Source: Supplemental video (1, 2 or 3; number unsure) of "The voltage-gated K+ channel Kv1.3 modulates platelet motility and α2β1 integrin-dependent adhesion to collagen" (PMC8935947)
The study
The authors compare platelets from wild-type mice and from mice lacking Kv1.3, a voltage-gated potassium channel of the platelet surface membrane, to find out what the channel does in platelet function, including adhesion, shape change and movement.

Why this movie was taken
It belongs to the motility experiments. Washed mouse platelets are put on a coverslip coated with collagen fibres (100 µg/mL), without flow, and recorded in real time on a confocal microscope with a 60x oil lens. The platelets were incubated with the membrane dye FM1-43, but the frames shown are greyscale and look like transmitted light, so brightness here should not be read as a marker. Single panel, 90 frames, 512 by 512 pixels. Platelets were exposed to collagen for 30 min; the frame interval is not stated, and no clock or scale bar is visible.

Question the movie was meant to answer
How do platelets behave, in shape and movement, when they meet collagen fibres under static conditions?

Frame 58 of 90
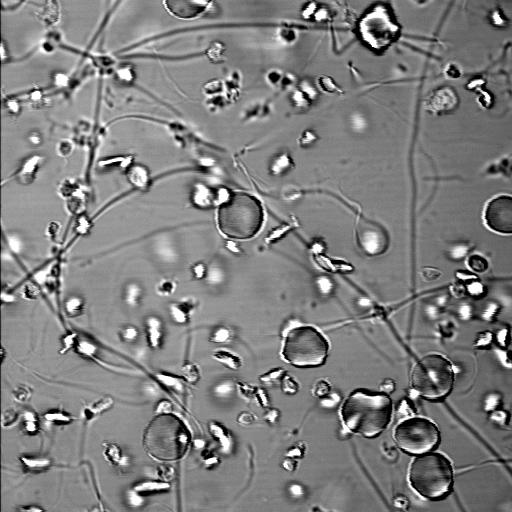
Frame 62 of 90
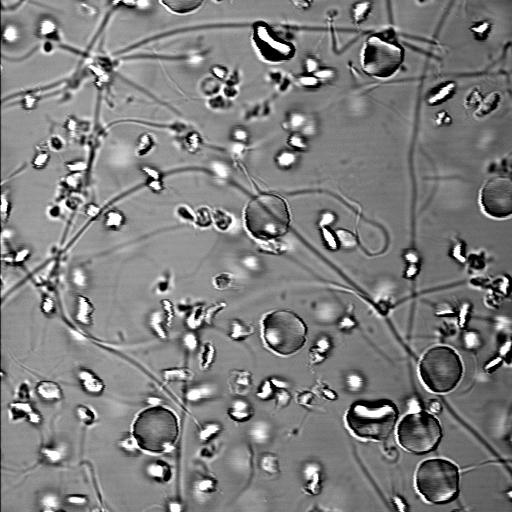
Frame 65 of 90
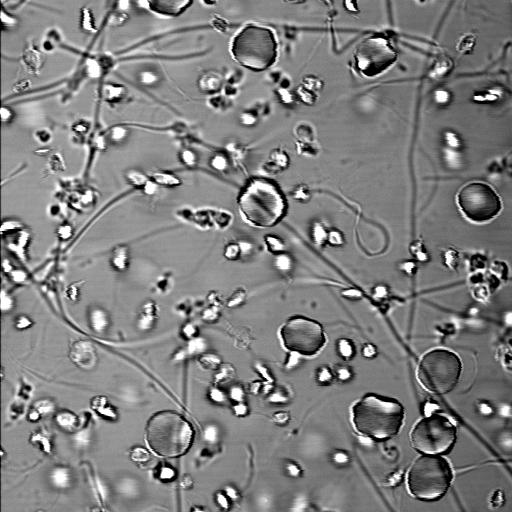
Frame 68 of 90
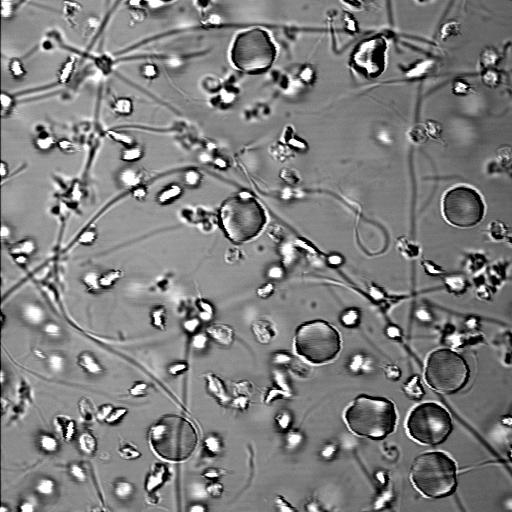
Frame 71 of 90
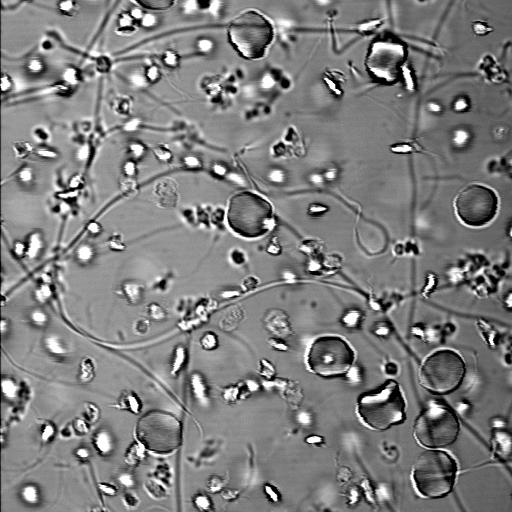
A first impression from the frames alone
The fibre reverses direction after a second platelet cluster appears on its path. At frames 59-62 the fibre's left arm swings quickly up against the central fibre, when only the central knot is evident there. Around frames 65-68 a dark lobed cluster forms at the head of the lower upright strand. By frames 71-73 the arm lies lower, runs past this new cluster, and then straightens toward it. Inference: a second anchor captured the fibre and redirected the pull, a tug-of-war between clusters. The fast first step could instead be release of a snag, and the left portion is faint in the middle frames.

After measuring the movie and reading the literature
Bowed collagen fibre straightens between two platelet clusters
In one fibre of one movie, a slack collagen fibre swings to the other side of its anchor point, comes to lie over a growing platelet cluster, and the bowed stretch between the two clusters then straightens; which cluster pulls was not tested.

This rests on one fibre in one movie, and the main mechanical question, which cluster pulls, could not be tested. I looked for a mark moving along the fibre and found none that was usable; the knot position is too noisy.

The event is real, but its order differs from the first reader's account. A single collagen fibre hangs between a platelet-covered bundle on the left and a knot on the thick central fibre. At frames 52-57 it sags below the line joining these anchors. From 57 to 62 both arms rise together: at x=300 the fibre goes from y=350 to 285, at x=115 from 374 to about 346. Static structures move by no more than about 1 px. The ends stay attached and intermediate positions are seen, so two different fibres are unlikely. The middle is out of focus, which suggests a swing in depth, though snag release remains possible.

The second cluster was not new. A stationary founder platelet sat there from frames 46-48, before the swing. Its persistent dark area then grew from 125 px at 60 to 363 at 68. The fibre beside it sharpened at 69-70, whereas static fibres did not. Only afterwards did the arch fall: x=300 is 279-282 from 63 to 71, 288 at 75, 295 at 81, and level to 90. So the right arch was not lower at 71, and straightening lies at about 72-79. The left arm shows a small dip, 342 to 347 px, at 68-72. The refuting order, descent before cluster, did not occur.

Grip by the second cluster followed by removal of slack by platelets is the best account, but grip and contraction are inferred. 'Tug-of-war' goes too far: a bow between two anchors straightens whichever end shortens it. Against a wider rule, only 1 of the fibre's 2 cluster-ended spans straightened; the left one is still bowed at frame 90. The cause of the first swing is unknown.

Neither other movie shows it (0 of 2), and the comparable one, SM0610, forms too few stationary clusters to test it. The paper states that wild-type platelets pull on collagen fibres and knockout platelets pull less; its figure for this assay plots platelet tracks, not fibres. Pulling and shortening of fibres by platelets and aggregates is established for fibrin (PMC5668372). What is left is one clear example of a known behaviour on collagen.

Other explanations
1. The central knot draws in the slack and the second cluster is a passive peg (35%). For: the knot was already attached; looks identical. Against: focus gain, cluster growth and left-arm dip all occur at the second cluster just before.
2. For the first step, snag release (25%). For: both arms move together; the fibre had crossed a lower fibre near (165,378). Against: motion spread over about five frames; frame interval unknown, about 20 s only if the 30 min fills 90 frames.
3. For the first step, out-of-plane swing of a bent fibre about its end anchors (45%). For: contour nearly conserved by eye, middle defocused, arm tangent at the knot turns over. Against: no z-stack.
4. For the first step, flow or contact with a passing red cell (10%); a red cell lies over the fibre at 55-57. Under 5% for the straightening, which is held to frame 90. The remaining 20% for the first step is pull by platelets not identified.
5. Two different fibres (under 5%): intermediate positions and common ends speak against it.
6. Drift or refocusing (under 3%): static fibres keep position and contrast.

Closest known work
Nearest opened: PMC5668372 (Nat Commun 2017, passages): platelets and small aggregates pull fibrin fibres hand over hand, shorten and kink them, pull transversely, keep hold of displaced fibre, and form secondary clusters. Same: gripping, shortening and retention of a fibre by platelet groups. Differs: fibrin not collagen, 3D clot, fluorescence z-stacks, no flip before capture. PMC8935947 (source, passages opened): collagen pulling in the same assay, stated without measurement. PMC10449797 (search opening only): model and experiment on fibrin pulling. PMC7281675 (search opening only): platelet spreading on collagen IV coatings. Left as new: only the order flip, arrival at a pre-seeded cluster, then straightening, for one collagen fibre. Seven searches, so absence elsewhere is weak evidence.

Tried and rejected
Wide-window ridge tracking jumped to passing platelets; only values agreeing with the kymograph are used. Guided tracking uses hand-set priors within 9 px, so it refines positions seen by eye and is not independent; many obscured columns gave no value. Patch-matching between movies was contaminated by cells and gave SM0610 20% of patches above 4 px late against 30% in the main movie, so it does not show a clear difference in fibre motion; overlays show no flip in SM0610. Stationary dark fraction (main 0.034 to 0.093; SM0610 0.0095 to 0.0126) suggests more clusters here, with shading in the baseline. Knot centroid and search for a mark moving along the fibre failed to tell which end pulls. A claim that clusters in general build taut links was dropped because the left span stays bowed.

